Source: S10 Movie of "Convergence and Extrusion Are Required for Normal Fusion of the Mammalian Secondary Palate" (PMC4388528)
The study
The two palatal shelves of the mouse embryo meet at the midline, and the epithelium between them must be removed for the tissue to become continuous. The authors film living palate explants and use drugs and mouse genetics to ask which cell behaviours and which parts of the actomyosin machinery are involved.

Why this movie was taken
To watch filamentous actin in individual cells during fusion, without drug treatment. The explant is an anterior palate from a Lifeact-mRFPruby transgenic mouse, dissected at E14.5 with recently adhered shelves and cultured oral surface down in soft agarose at 37°C. Lifeact labels filamentous actin in all cells, epithelium and mesenchyme alike; it is shown in grey. Spinning disk confocal, one optical plane (Z2, 5 µm deep), single panel. Images every 10 min for 7 h 40 min; clock at lower right (h:min:s). Scale bar 20 µm. Yellow arrowheads and colour highlights were added by the authors to mark cells of interest; some frames appear to be repeated.

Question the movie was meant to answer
How do the epithelial cells between the shelves, and their actin, behave over time, and what happens to the marked cells and their neighbours?

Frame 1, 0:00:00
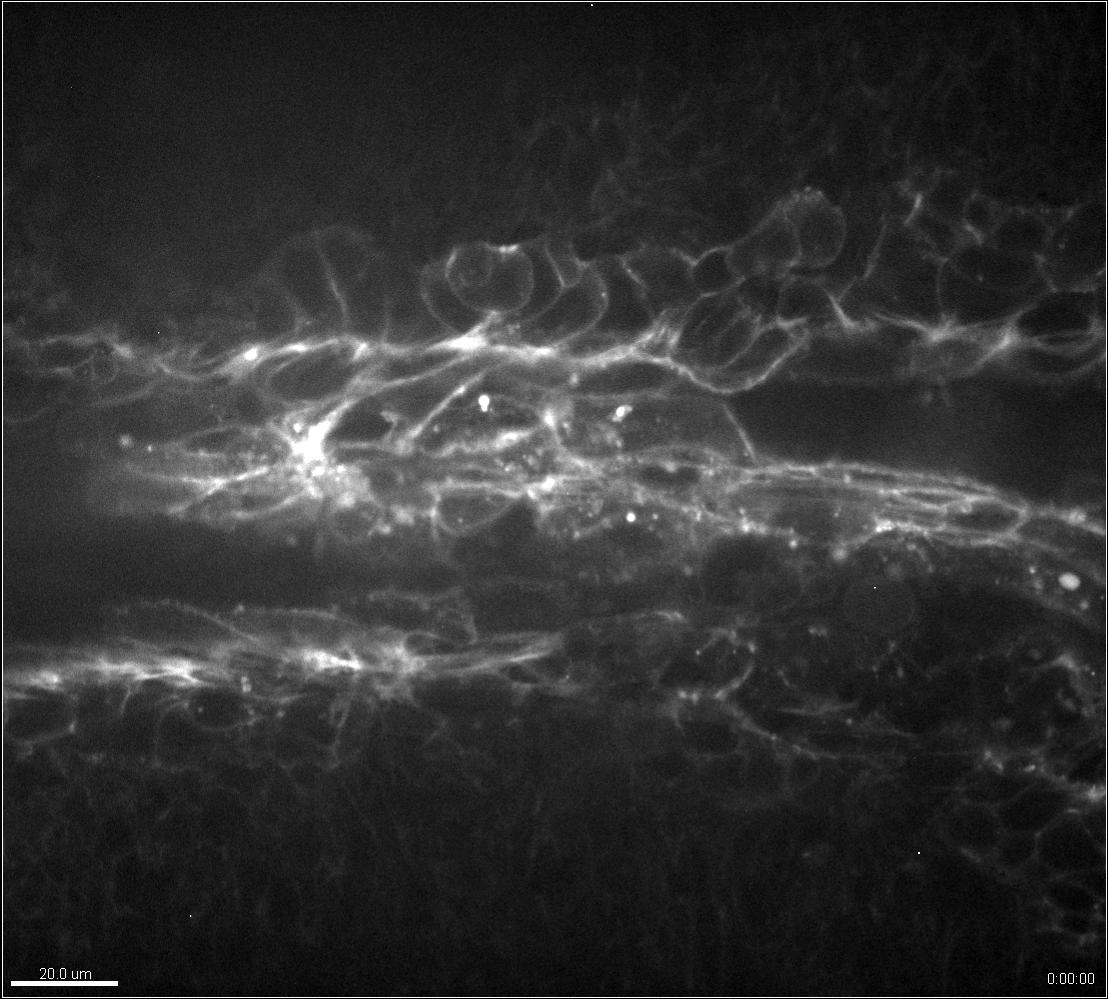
The secondary palate forms when two shelves, each a mesenchymal core covered by basal epithelium and flattened periderm, meet and stick at the midline. The epithelium trapped between them must then be cleared so that the mesenchyme can become continuous. Proposed routes include death, migration or intercalation of cells, and their extrusion from the layer. The last three would need actomyosin to pull on cell junctions, so Lifeact can show where F-actin gathers as individual cells change shape or leave, though it does not measure tension.

At the start, the epithelium is still broad and not yet a single thin seam. Weakly labelled mesenchyme flanks it on both sides. Along each shelf, epithelial cells border a dense, nearly continuous band of F-actin, probably their apical junctional cortex facing the other shelf. On one side, these cells are plump and rounded. Between the bands lie stretched cells, possibly periderm, and several of their actin-rich borders converge on one intense focus like spokes. That arrangement suggests a contracting multicellular junction, perhaps around a cell being squeezed out, but one frame cannot show contraction. Bright puncta nearby may be blebs or cell fragments. The dark gaps may be open space or cell bodies outside this optical plane, so shelf contact looks incomplete at this depth.

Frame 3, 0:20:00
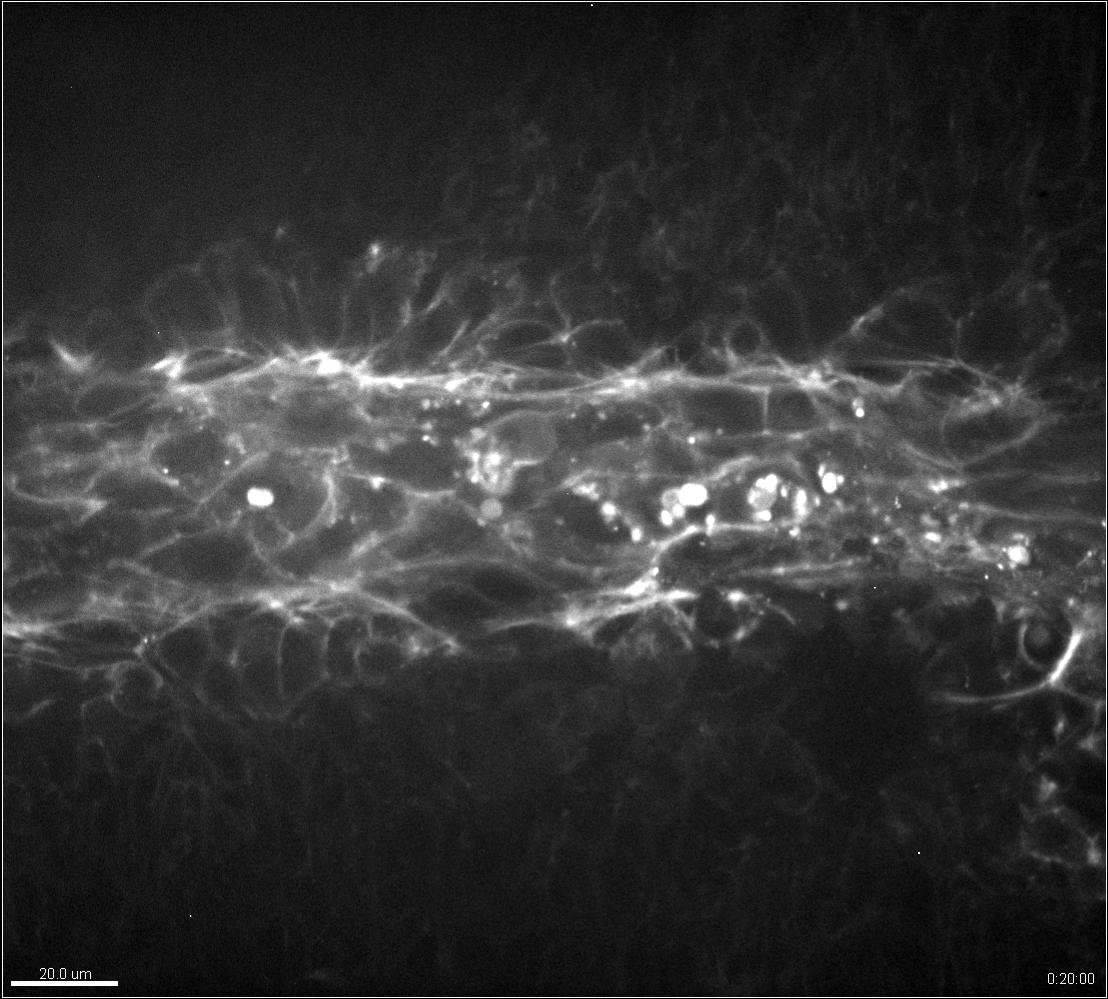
The two shelves are now joined by a continuous sheet of cells, and the epithelium between them is rearranging quickly. The actin-rich bands along the shelves have come closer, from roughly 55-60 to 45-50 µm apart. By 10 min, large cells with thin cortical actin already occupy part of the dark gap, and by 20 min stretched cells reach both bands. These cells may have spread or been drawn in, but a shift of tissue through this single plane could also reveal them, since most individual cells cannot be followed between frames.

The intense spoke-like focus weakens within 10 min, a compact bright body sits near one band at that time, and then clusters of rounded bodies appear along the middle. The clusters look like blebbing or fragmenting cells, perhaps dying or extruded periderm. Their link to the earlier focus is unproven, so its disappearance does not show a completed extrusion. The shelf-edge bands persist, consistent with a stable junctional cortex beside a more changeable middle layer.

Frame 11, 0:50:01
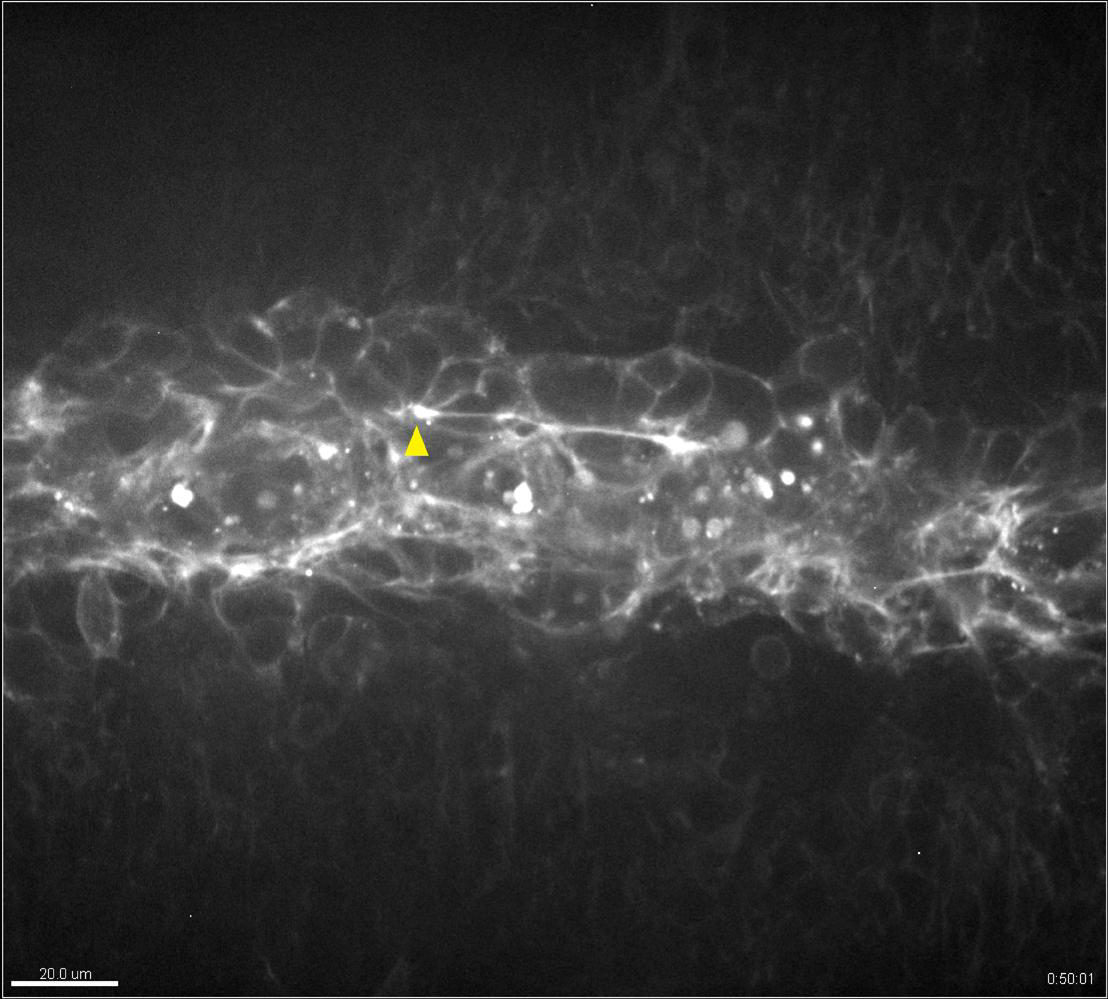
The epithelium is converging toward the midline while basal-layer cells along one shelf close around a small cell profile that becomes an intense actin focus. The shelf-edge bands come steadily closer, from about 45 to roughly 25 µm in the middle of the field, as the stretched cells between them become crowded. Active epithelial contraction could do this, but so could the mesenchyme pressing the shelves together, or drift in depth.

At 40 min, four marked cells form a fan, their narrow ends meeting at a circled profile about 4 µm wide, dark inside, with F-actin and bright puncta around its rim. Ten minutes later a compact focus, about 5 µm long, sits there at the arrowhead, with wedge-shaped neighbours converging on it. It joins a cable about 50 µm long, whose older bright node lies about 20 µm away and stays near its place, so this focus probably formed on the spot. The small cell, or its apex, has probably been constricted, as in contractile rosettes elsewhere. Extrusion is possible, but no cell is seen leaving.

The band on this shelf now breaks up beyond the focus, so it is less stable than I suggested. Rounded bodies persist in the middle layer.

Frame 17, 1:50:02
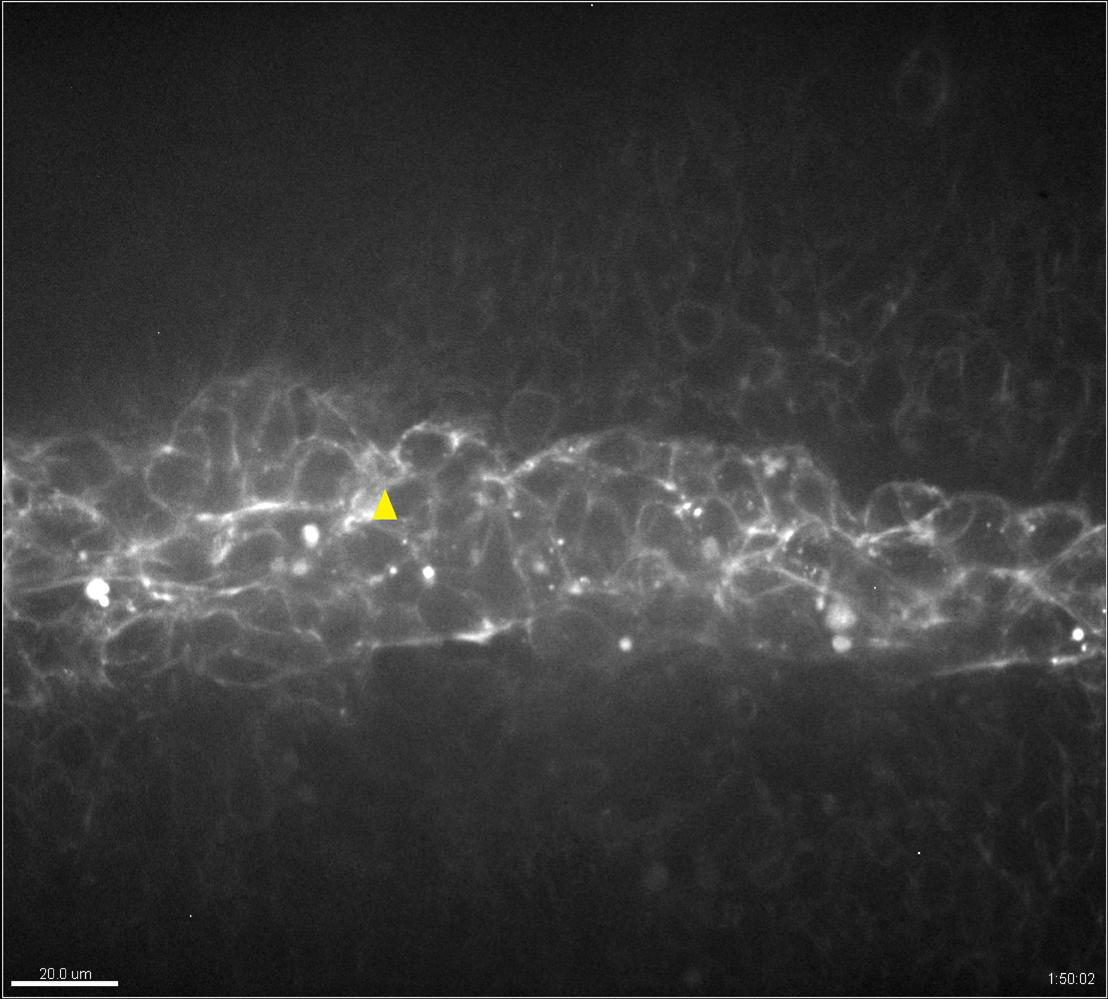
The epithelium is becoming a more compact, mixed multicellular sheet, as the two actin bands that marked the separate shelf surfaces break down. In the middle of the field it narrows from about 52 to 40 µm. Where bands remain, the gap between them closes from about 27 to 15 µm, and the large middle-layer cells are squeezed into thin strips. Elsewhere, polygonal cells now fill the seam. Basal cells from opposite shelves have probably begun to intercalate, though pressing from the mesenchyme or a change in depth could contribute, and cells cannot be assigned to a shelf.

At the arrowhead, wedge-shaped cells form a clear fan around a compact focus until 1:10, supporting a real multicellular vertex. The long cable shortens to about 25 µm by 1:00 and is gone by 1:10, so the focus outlasts it; the focus itself spreads into a fibrous patch from 1:20. The vertex may be resolving after cells exchanged neighbours or one left, but no departing cell is visible. Bright round bodies remain along the middle, so clearance of probable debris is incomplete.

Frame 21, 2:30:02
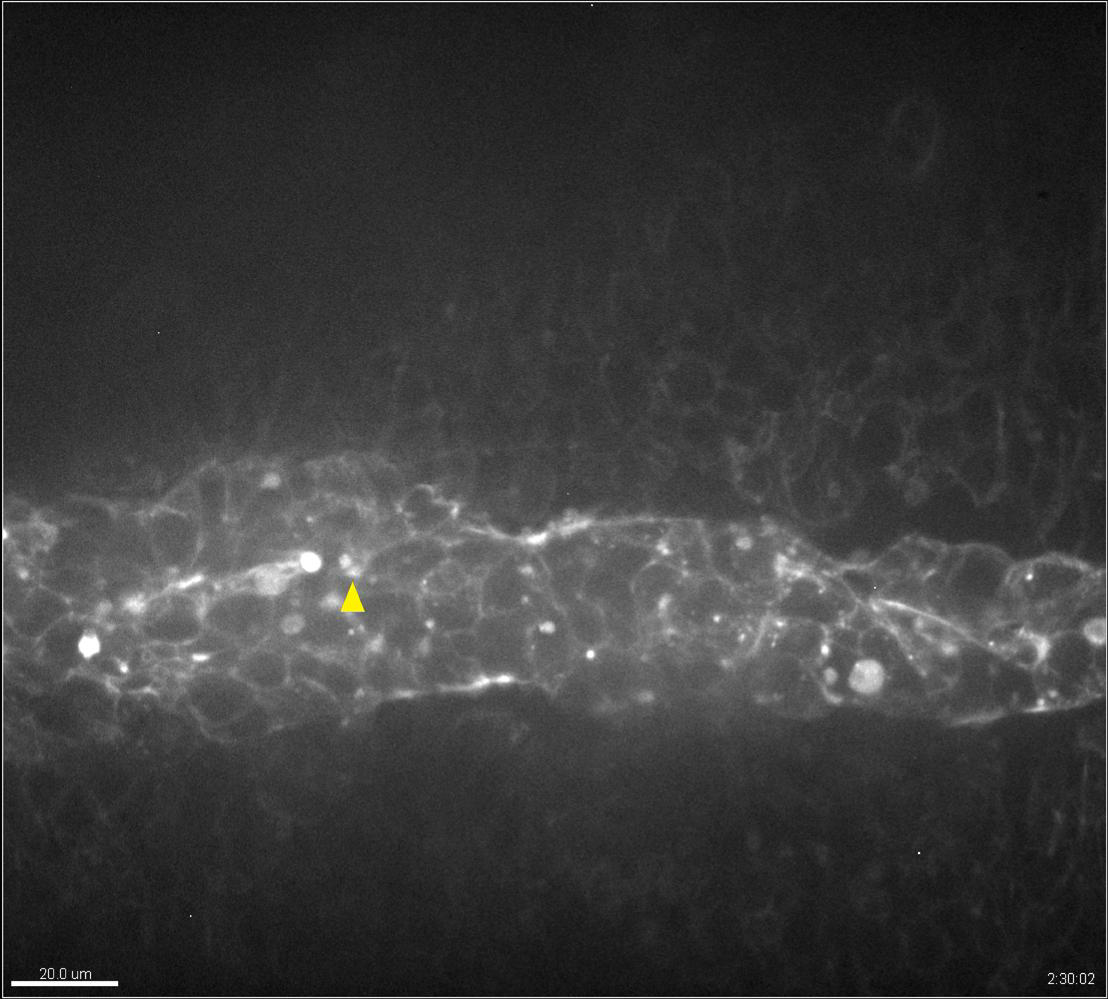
The vertex at the arrowhead has finished disassembling, and small rounded bodies now occupy its place, which fits local cell loss better than a simple neighbour exchange. The fibrous actin patch becomes a beaded strand by 2:00, and bodies about 2-3 µm wide sit there from 2:10. They may be remnants of a cell squeezed out of the layer, or blebs from a dying one, but no intact cell is followed out and Lifeact cannot report death.

Close by, a spindle-shaped, strongly labelled cell appears at the end of the remaining band by 2:20 and is still there at 2:30, with a compact bright body at its tip. It may be a flattened periderm-like cell entering this plane, or a cell starting to condense; its outline alone does not decide.

Meanwhile the epithelium narrows only slightly, from about 40 to 35 µm mid-field. One epithelial-mesenchymal border straightens along a continuous actin cable, roughly 40 µm long, by 2:20-2:30, and a cable persists on the opposite border. Both could help pull the epithelium tight, though Lifeact does not show force.

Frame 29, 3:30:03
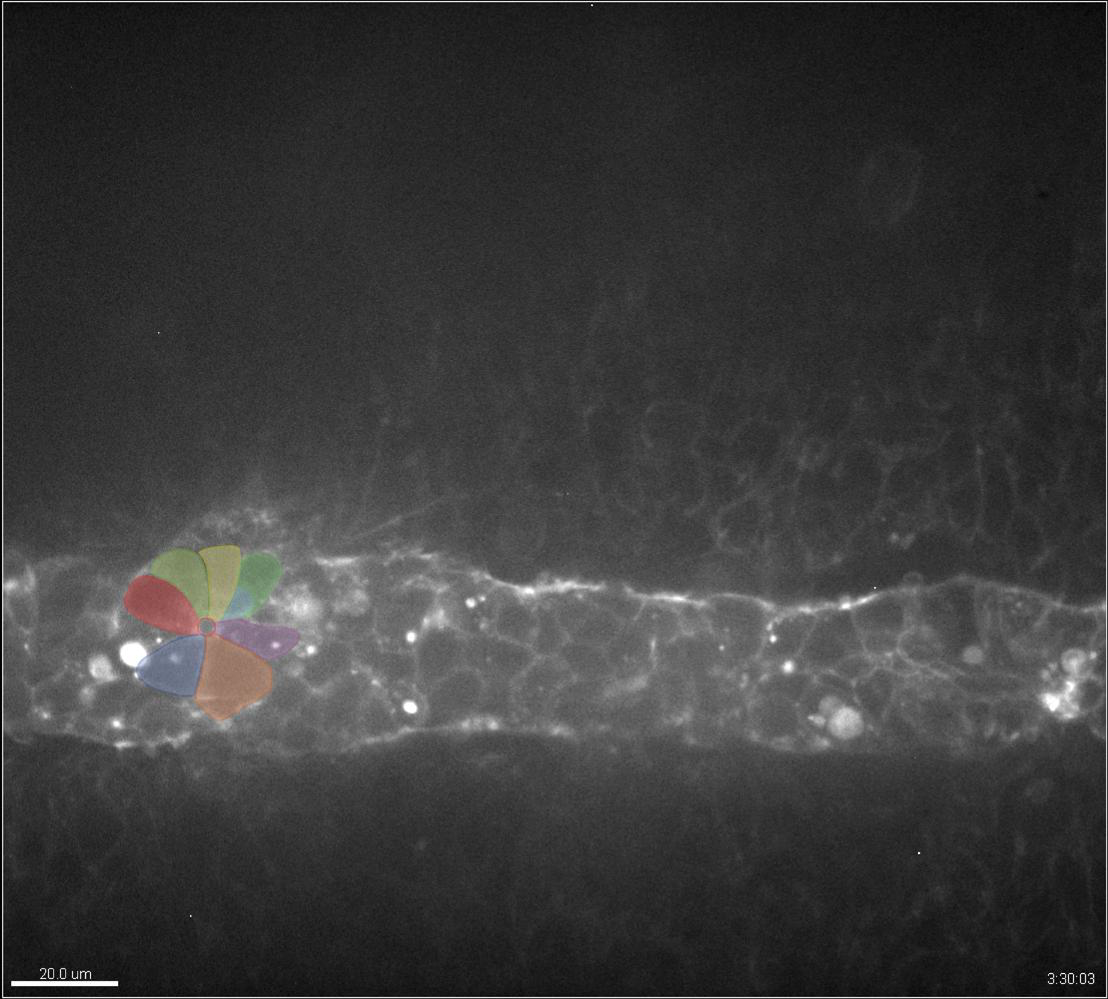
The epithelium is consolidating into one cell sheet between two actin-lined borders, as the last shelf-surface bands inside it dissolve. The band near the former arrowhead stays clear until 2:50, beside the spindle-shaped cell, which now has an actin rim; the cell is lost and the band frays at 3:00-3:10, and by 3:20 polygonal cells lie across its place. The opposite shelf's remnant also weakens, while cables along both mesenchymal borders persist and one becomes nearly continuous. Mid-field width falls only by about 2-5 µm, to about 28 µm, while the part where the band dissolved narrows more, to about 40 µm. Border contraction, internal intercalation or mesenchymal pressure could contribute.

There, about seven highlighted cells now form a rosette around a site 2-3 µm wide. They probably surround a shrinking cell or a shared vertex, without the intense F-actin focus seen earlier. Rosettes can precede extrusion or neighbour exchange; this moment cannot distinguish them, and shelf origin remains unknown.

Near the arrowhead, the bodies become one grainy rounded body at 2:40. Others nearby brighten and blur by 3:30, and a blebby cluster builds farther along the seam, suggesting continuing cell breakdown or movement out of plane.

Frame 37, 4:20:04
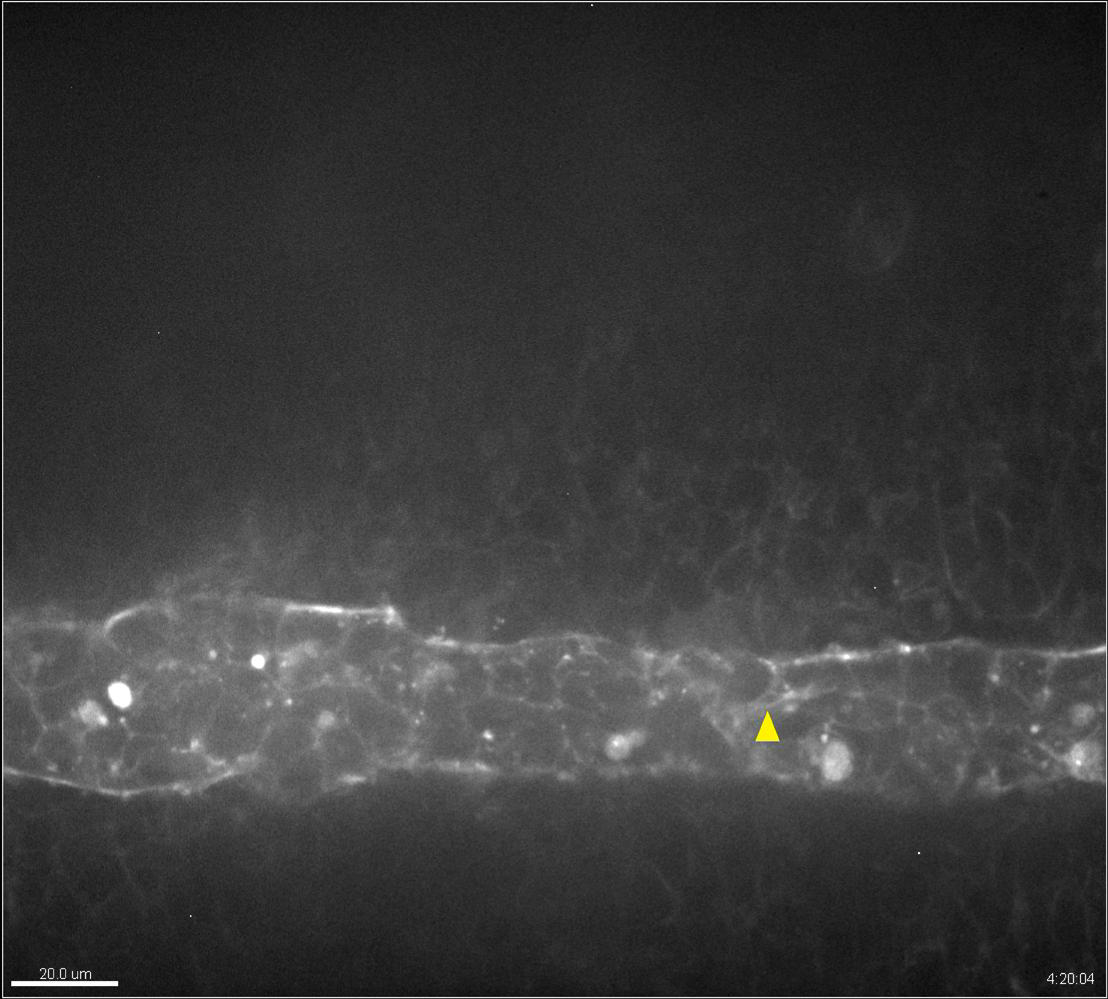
The rosette resolves with a compact body at its centre, which favours loss or fragmentation of a central cell over neighbour exchange alone. The ring-like site gains F-actin on its edge at 3:40, breaks into a few faint puncta at 3:50, and at 4:00 holds a single bright body about 2 µm across, at the arrowhead. A dimmer body, probably the same one, remains there at 4:10-4:20, as the radial pattern gives way to ordinary polygonal cells. It is much smaller than a cell, so it may be an apical remnant, a fragment or the tip of a cell leaving the plane; complete extrusion is not shown.

Mid-field width falls modestly, from about 27 to 24 µm, and the former rosette region, still a bulge, from about 39 to 37 µm. There, the ragged mesenchymal border sharpens into arcs and a straight cable about 20 µm long, and the opposite border smooths, consistent with tightening around the bulge.

The cable I called nearly continuous now has gaps. Near the new arrowhead, actin strands turn inward from its broken end, perhaps forming another contractile junction. Farther along the midline, a faint elongated body becomes brighter and rounder, and older bodies persist, so probable cell breakdown continues alongside rearrangement.

